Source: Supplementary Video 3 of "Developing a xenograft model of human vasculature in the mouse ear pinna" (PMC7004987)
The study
The authors culture pieces of human subcutaneous fat in Matrigel, implant them into the ear pinna of immunodeficient NSG mice, and image the graft in the living, anaesthetised mouse by multiphoton microscopy. They use it to study red blood cells infected with the human malaria parasite Plasmodium falciparum (strain ItG, trophozoite stage).

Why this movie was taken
It is one of three intravital recordings of infected cells in the graft. Mice first received TNFα, fluorescent anti-human CD31 antibody (labels human blood vessels) and unlabelled uninfected red cells; infected red cells labelled with the dye CMTPX were then injected into the tail vein. The paper gives no colour key: the small bright red spots are probably CMTPX-labelled cells and the dimmer red tubes probably labelled vessels; the source of the faint blue is not stated. Single panel, 150 frames, about 1 s apart, printed clock 0 to about 2 min 25 s. Scale bar 20 µm.

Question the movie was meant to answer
How do labelled infected red cells behave in the vessels of the graft, where are they seen, and does this change over time?

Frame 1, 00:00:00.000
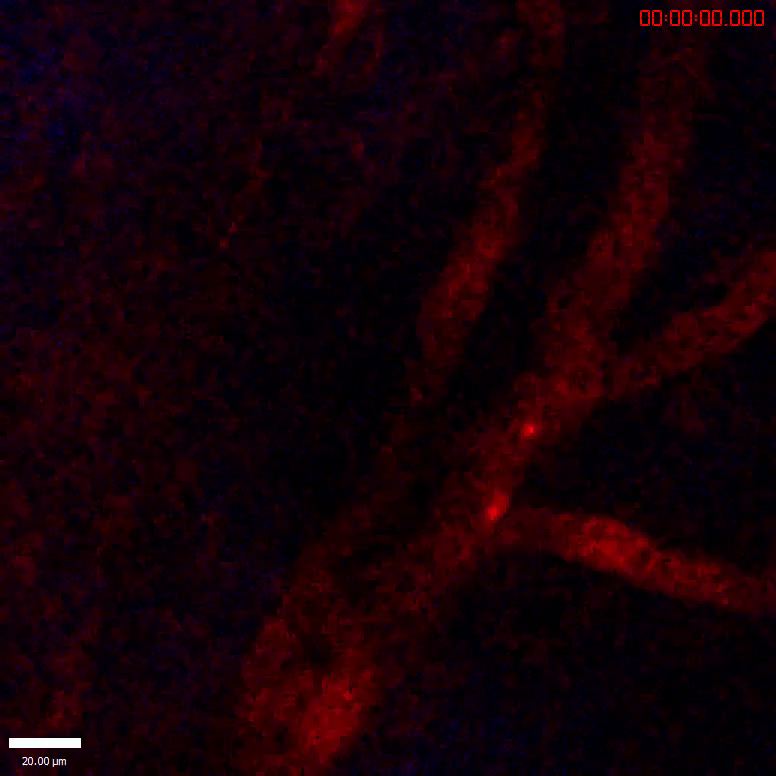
The system is a small vascular network in a human fat graft, kept perfused by a living mouse. Its branching tubes are roughly 10–20 µm across, the calibre of large capillaries or small venules, and their dim signal fills them evenly from wall to wall. Anti-CD31 bound only to endothelium should be strongest at the two walls, so the signal probably comes at least partly from the lumen, such as antibody still in plasma or shed dye. It therefore shows where blood can run, but does not by itself prove that the lining is human. Several branches converge on one trunk, but a still frame cannot give flow direction.

A normal red cell deforms and slips through such vessels without sticking. From other work, a trophozoite-stage *P. falciparum* cell is stiffer and displays the parasite adhesin PfEMP1, which can bind endothelial receptors; ItG cells bind mainly ICAM-1, with some affinity for CD36, and TNF raises endothelial ICAM-1 (PMC5499065). The pretreatment should therefore favour capture. The experiment asks whether infected cells flow past, roll, pause or stay bound in human vessels.

At time zero, two compact bright bodies, probably CMTPX-labelled infected cells, lie about 25 µm apart within the trunk, one just below the upper fork and the other at the mouth of a side branch. Each is a few micrometres across, and the lower one is slightly elongated. Fast-flowing cells would more likely appear smeared or be missed, so these may be slow or adherent, perhaps held near junctions where flow is disturbed. Only persistence in later frames can test that.

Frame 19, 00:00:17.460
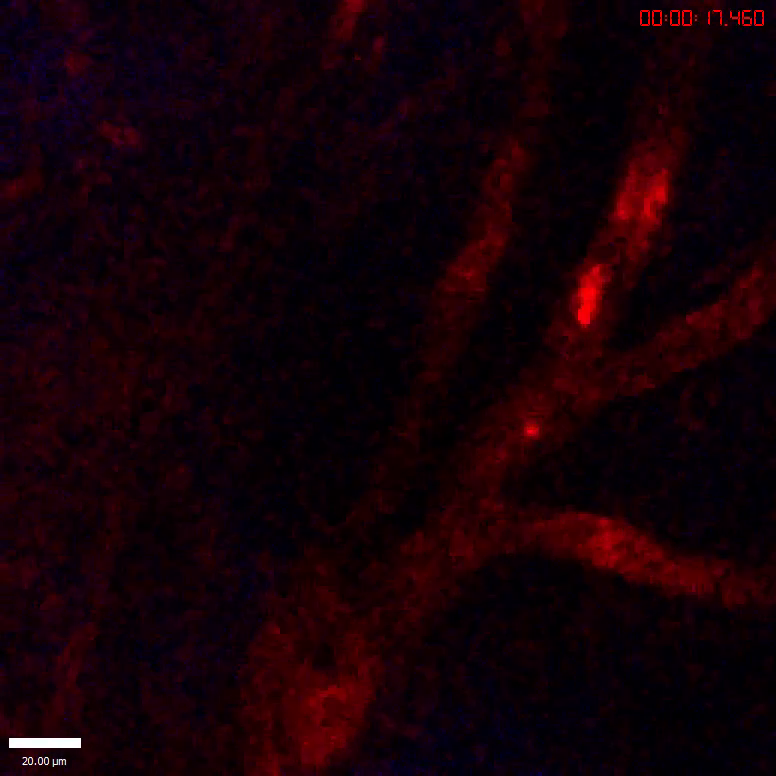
One labelled cell is probably held against the endothelium while others pass: the bright body just below the upper fork keeps its position for all 17 s. Holding still in a perfused vessel fits firm adhesion, perhaps PfEMP1 binding ICAM-1 or CD36, better than rolling. The receptor is not shown, however, and mechanical lodging or a stuck cell fragment, since the body is only about 4 µm across, remains possible.

The body at the side-branch mouth had left within 1 s, so the earlier suggestion that both might be adherent now holds only for the upper one; the lower was in transit or briefly paused. Another cell gives a true brief pause: at 3.9 s a body lay about 11 µm from the held one, on its fork side, kept that place for about 1 s and was gone by 5.8 s. Infected cells can therefore linger here without being captured, by a short-lived bond or a slow patch of flow.

In the last second, much brighter material entered the upper branch: an elongated body about 15 µm long, with a broader patch behind it toward the top of that branch. Both exceed a single red cell, so they are probably clustered labelled cells or cells stretched by motion during scanning. One sighting gives neither direction nor attachment.

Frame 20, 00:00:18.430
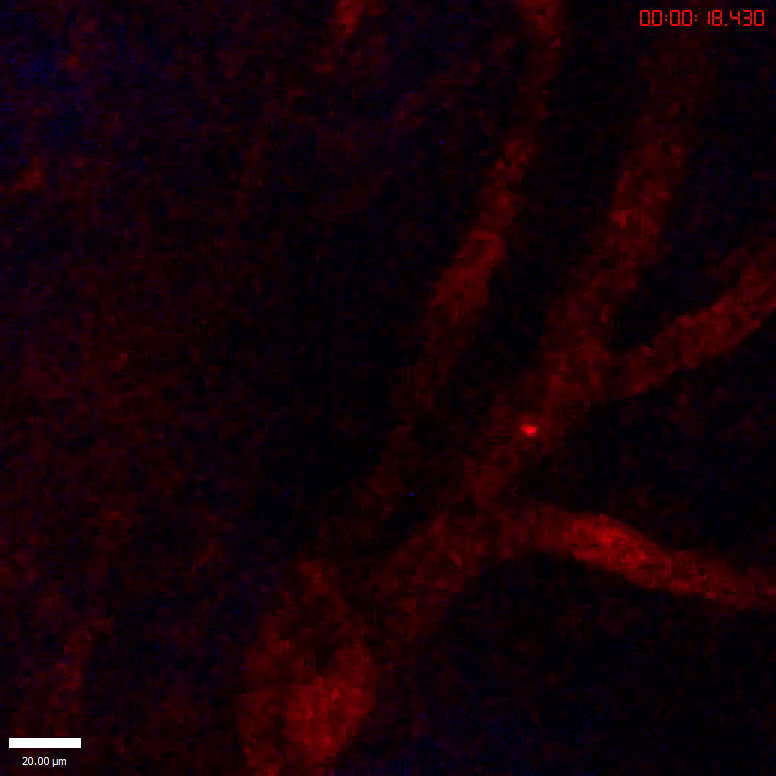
The upper branch is still carrying blood, and the bright material in it was in transit rather than attached: the elongated body and the broader patch behind it have both gone within 1 s. If they stayed in the imaged plane, they had to cover roughly 80–150 µm to leave the field, depending on direction, which is a plausible speed for small vessels. That favours flowing labelled cells, grouped or stretched by motion during scanning, over cells bound to this stretch of wall. Their exit was not caught, so direction remains unknown and they may have moved out of focus.

The small body below the fork stays put, within about 1 µm. It is much narrower than the lumen around it, so simple plugging is unlikely and a local wall attachment is the better guess, probably PfEMP1 binding an endothelial receptor. If the passing cells went down this trunk, the attachment withstood their passage.

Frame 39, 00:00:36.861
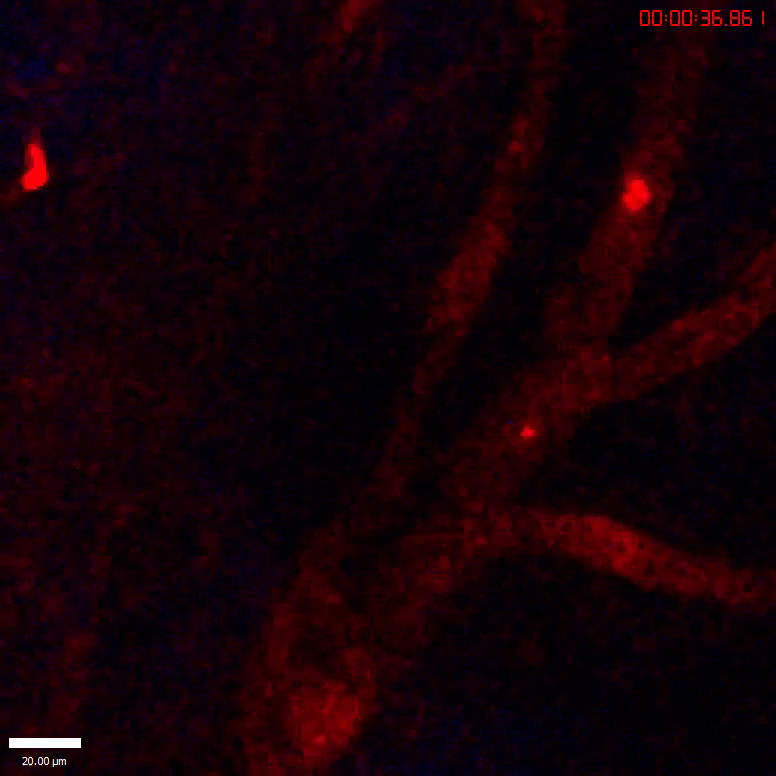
The network keeps delivering labelled cells while one body stays held. The small body below the fork occupies the same spot, within about 1 µm, so it has now been retained for about 37 s. That strengthens the case for firm attachment over rolling or a brief pause, though its receptor and whether it is a whole cell remain unknown.

Elsewhere, labelled cells crossed both arms. One lay in the upper arm at 23.3 s. At 28.1 s each arm held a body, and at 29.1 s a bright one lay where the right-hand arm meets the fork, about 25 µm nearer the fork than the earlier body in that arm. If those two are one cell, the right-hand arm runs toward the trunk, but different cells are equally possible. Another body was in the right-hand arm at 31 s, and one now sits in the upper arm. Each was gone by the next second, so blood carrying infected cells perfuses both arms and delivers them intermittently.

A third, elongated body lies far from the main network, where vessel signal is faint, perhaps in an out-of-focus or separate vessel. No second site has yet shown lasting retention, so capture here looks rare.

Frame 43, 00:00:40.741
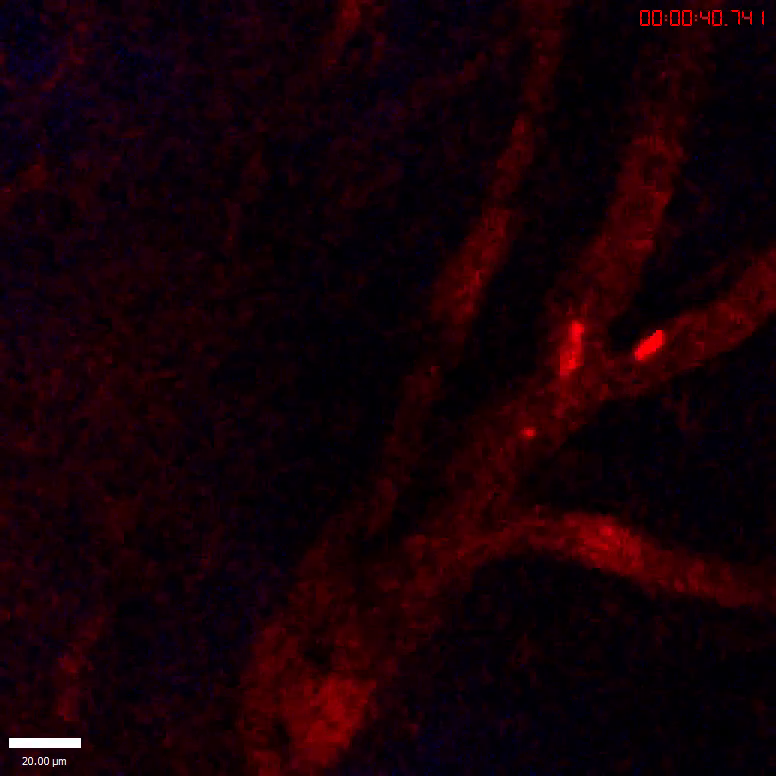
Blood is carrying labelled cells through both arms of the fork, while the small body just downstream or upstream of it stays held. Two bright bodies are now beside the fork, one about 15 µm long at the base of the upper arm and one about 11 µm long in the right-hand arm. Neither was there 1 s earlier, so they arrived quickly. Each is stretched along its own vessel, as expected of flowing cells drawn out by scanning, deformed by shear or travelling in short trains. They could be converging or dividing at the fork; one sighting cannot say.

The earlier bodies in the upper arm and far from the network both vanished within 1 s, so any pause was brief. A dim, broad patch, probably a labelled cell out of focus, crossed the upper arm and was likewise lost within 1 s.

The held body has now lasted about 41 s, still the only lasting retention, which favours a local attachment over generally sluggish flow.

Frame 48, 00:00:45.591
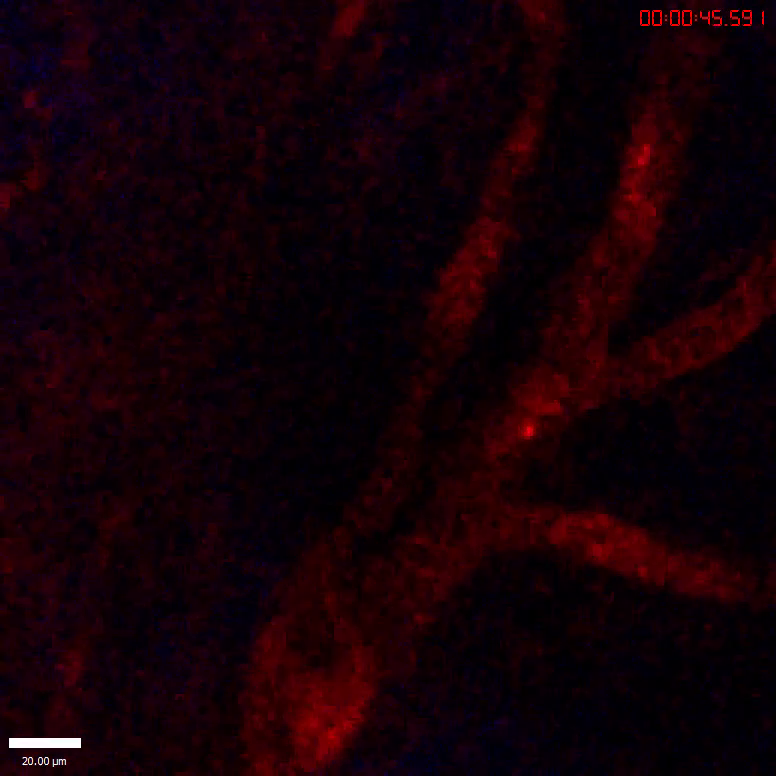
Labelled cells are still flowing through, and the held cell or fragment is not collecting them. Both elongated bodies beside the fork left within 1 s. If they stayed in focus, the one in the right-hand arm covered at least about 40 µm by the shortest way out, so it was flowing rather than adherent.

Near 43.7 s another body, about 8 µm long, lay in the trunk roughly 12 µm from the held one, and it was gone in the next second. It sat almost exactly where another cell paused for about a second near 4 s, so infected cells repeatedly come close to the held body and leave. That supports the guess that the attachment withstands passing cells. Neither visitor was captured, which suggests binding is local and infrequent: it depends on a cell contacting receptor-rich endothelium, and midstream cells may never do so.

The held body has now stayed within about 1 µm for some 46 s. Dim patches just above it and in the upper arm are probably labelled cells out of focus. Flow direction remains unresolved.

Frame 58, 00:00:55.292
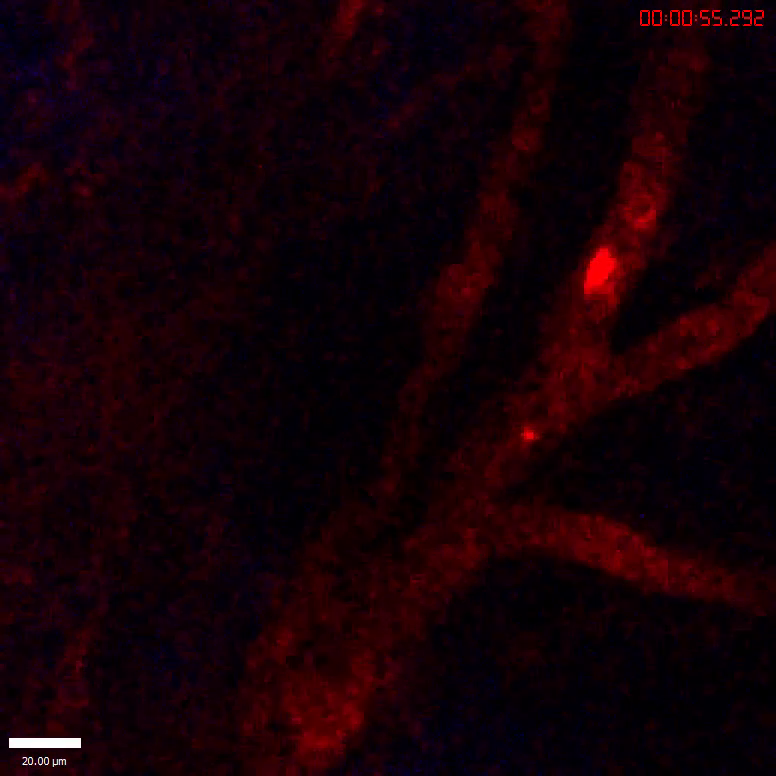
The graft keeps receiving labelled cells in bursts, and the held body is still the only one retained. It remains below the fork for roughly 55 s now; it has shifted about 1.5 µm since the start, but the neighbouring vessel wall has edged the same way, so this is not clear rolling.

At 46.6 s a brighter, elongated body lay directly on the fork side of the held one, about 8 µm away, and was gone in the next second. Even a cell that came this close was not captured. Another crossed the base of the upper arm at 51.4 s and also left within 1 s.

At the end, a body about 12 µm long appears in the upper arm, close to one wall and about 50 µm from the held body. It arrived within 1 s. From other work, stiffened infected cells marginate toward the wall while more flexible red cells keep to the centre (PMC13507170), which would favour contact, but one sighting does not show adhesion.

Another elongated body appeared far from the network at 48.5 s and was gone by the next second, so labelled cells again reached that faint region without lasting capture.

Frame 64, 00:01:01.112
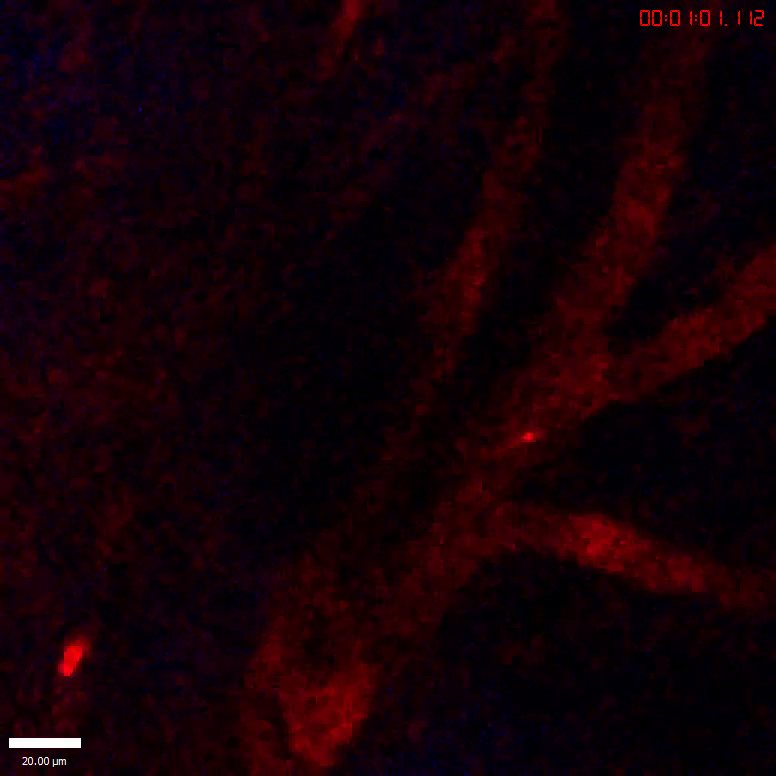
Infected cells keep passing through the graft without being captured, and the body below the fork is still the only one retained, now for some 61 s. It lies about 2 µm from where it began, a shift the nearby vessel wall largely shares, so it is probably being carried with the wall.

The body near the wall of the upper arm was gone in the next second. If it stayed in focus, it travelled at least about 80 µm, so its position near the wall did not lead to firm adhesion. A dimmer body appeared within a few micrometres of that site near 59.2 s and also left within a second. This probably reflects a shared flow path, though a brief slowdown there is possible.

The right-hand arm carried a body near 58.2 s, also lost by the next second. It lay oblique to the vessel, which fits scan distortion of a moving cell.

Two labelled bodies also appeared, about 2 s apart, in widely separated places outside the main network. The first was gone within a second, and the second lies along a faint vessel streak. Vessels that are faint here, perhaps slightly out of focus, are therefore probably perfused too.

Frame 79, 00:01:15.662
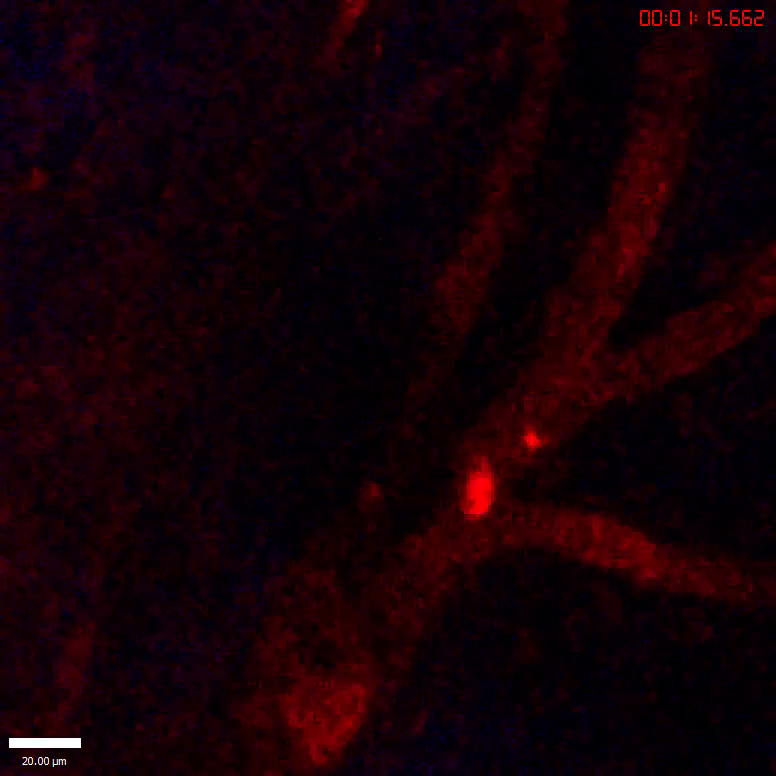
The thinner vessel beside the upper arm now reveals its flow direction. One labelled cell entered its top at 1:05.0 and can be followed almost frame by frame, well over 100 µm, toward the broad lower end of the network. It moved at about 24 µm/s near the top, slowed to about 8 µm/s in the middle stretch, where the tube looks wider, then sped up to about 15 µm/s on its fainter continuation beside the trunk. Slowing where the lumen widens and speeding up again fits a cell carried by slow blood flow better than rolling, although weak wall contact is not excluded.

The main network is still being crossed without gaining a second site of retention. Bright bodies in the upper arm and at the fork at 1:05.0, and in the right-hand arm at 1:09.8, each left within 1 s. A larger one, about 14 µm long, has appeared within the last second at the side-branch mouth, roughly 20 µm from the held body and near where a body sat briefly at time zero; adherence can't yet be judged.

The body below the fork has lasted some 76 s. It has shifted about 2.6 µm in all, partly with the vessel wall.

Outside the network, labelled cells appeared at 1:07.9 and 1:10.8, then were gone by 1:13.7, consistent with transit.

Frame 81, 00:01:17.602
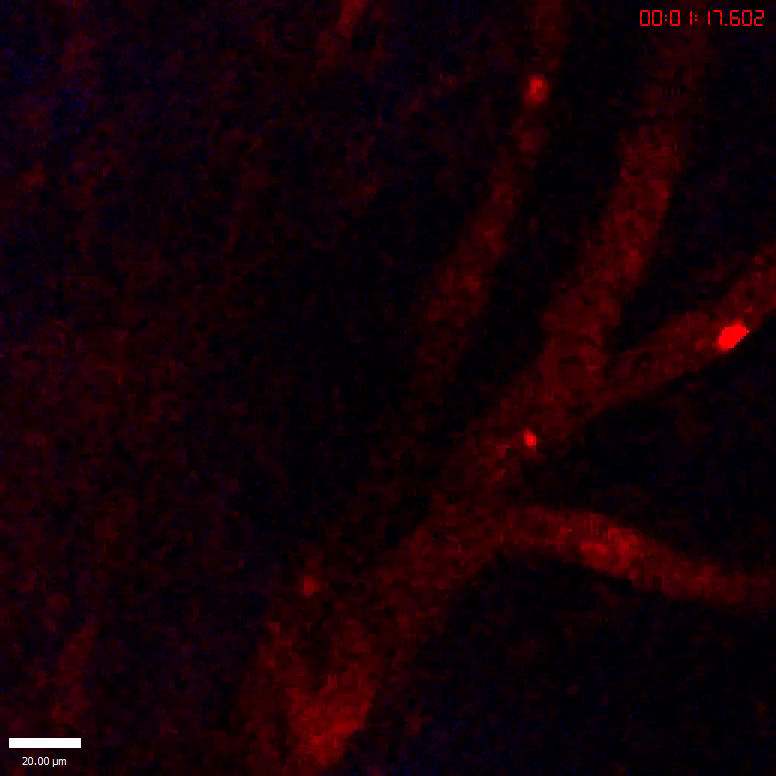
The thinner vessel is carrying a second labelled cell the same way as the first, so its blood runs steadily toward the broad lower end of the trunk. The new body entered its top and advanced about 23 µm in 1 s. The earlier, dimmer one, on the faint continuation of this vessel beside the trunk, made two further steps of about 16 µm/s. Two cells moving alike, with nearly even steps, favour slow perfusion over stop-and-go rolling, though steady rolling is not excluded. If the two vessels join at the broad end, the network is probably converging like a venule, but flow in the trunk itself remains unseen.

The large body at the side-branch mouth was gone within 1 s, so it was in transit. Another, about 9 µm long, has just appeared near the wall of the right-hand arm, too recently to judge. The body below the fork, held for some 78 s, remains the only retained one.

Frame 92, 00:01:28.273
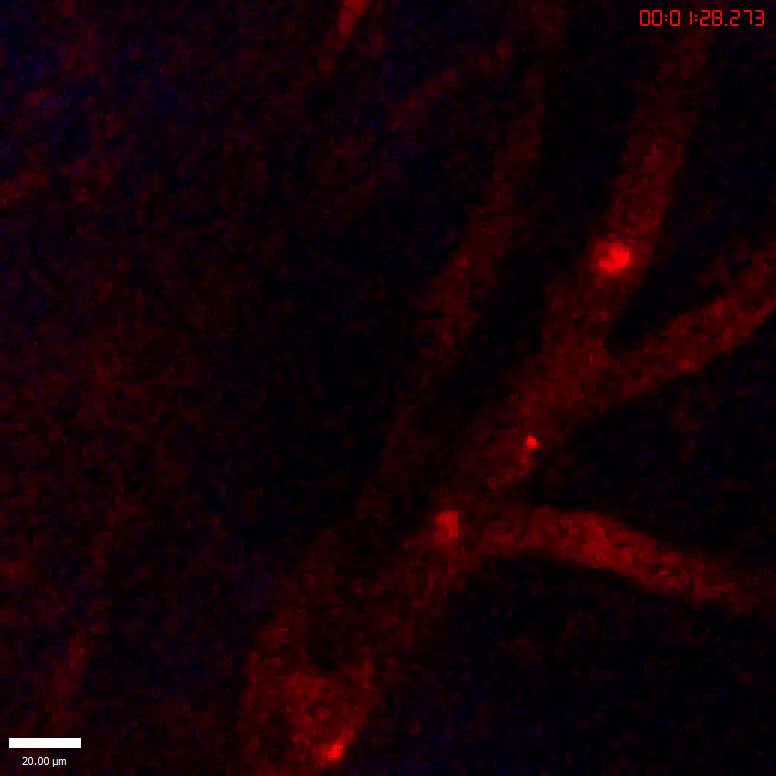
The thinner vessel drains into the broad end of the network, and a labelled cell slows sharply on arriving there. The body near the top of this vessel can be followed in every frame, moving at about 20–35 µm/s until it reaches the junction at 1:23.4. Its steps then shrink smoothly, to about 12 µm/s and then 6–7 µm/s, as it hugs the trunk-side wall of the broad end. The continuous track makes one cell much more likely than a replacement from the trunk, and it probably brightened by coming into focus. Blood slows on entering a wider lumen, which may be enough to explain this; rolling through brief adhesin–receptor bonds is the alternative, but the even speed gives no sign of stops. It is not firm adhesion.

The dimmer body beside the trunk took the opposite flank at about 15 µm/s, then was lost from view.

The right-hand-arm body left within 1 s, so it was transit. Others crossed the fork and upper arm between 1:19.5 and 1:27.3, none staying. New bodies in the trunk and upper arm can't yet be judged. The body below the fork has now held for about 88 s.

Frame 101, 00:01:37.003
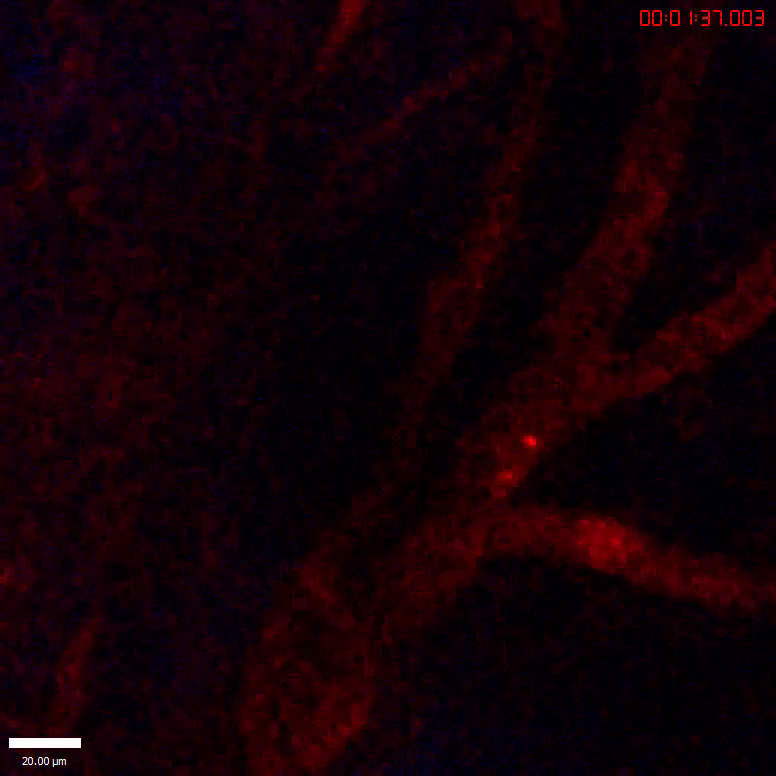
The held body probably now has a companion: a second, dimmer body has stayed about 9–13 µm away along the same wall, on the side toward the side branch, in every frame since 1:29.2, for about 8 s, after a much fainter streak there from about 1:20. Its shape shifts from a rounded patch to a streak nearly joined to the held body, then a compact spot. This could be another infected cell stopping on receptor-rich endothelium, or a deformable cell tethered to the first. This revises the earlier view that the held body gathers nothing, though 8 s cannot establish firm adhesion. If the streak is pulled downstream, the trunk drains toward the broad end, but this remains a guess.

The creeping body at the broad end kept moving and left the field at 1:29.2 rather than arresting. Another appeared near that wall at 1:33.1 and was lost within 1 s. A bright body lay beside the held one at 1:32.2 and was gone a second later, and bodies in both arms also passed through. The original body has now held for about 97 s.

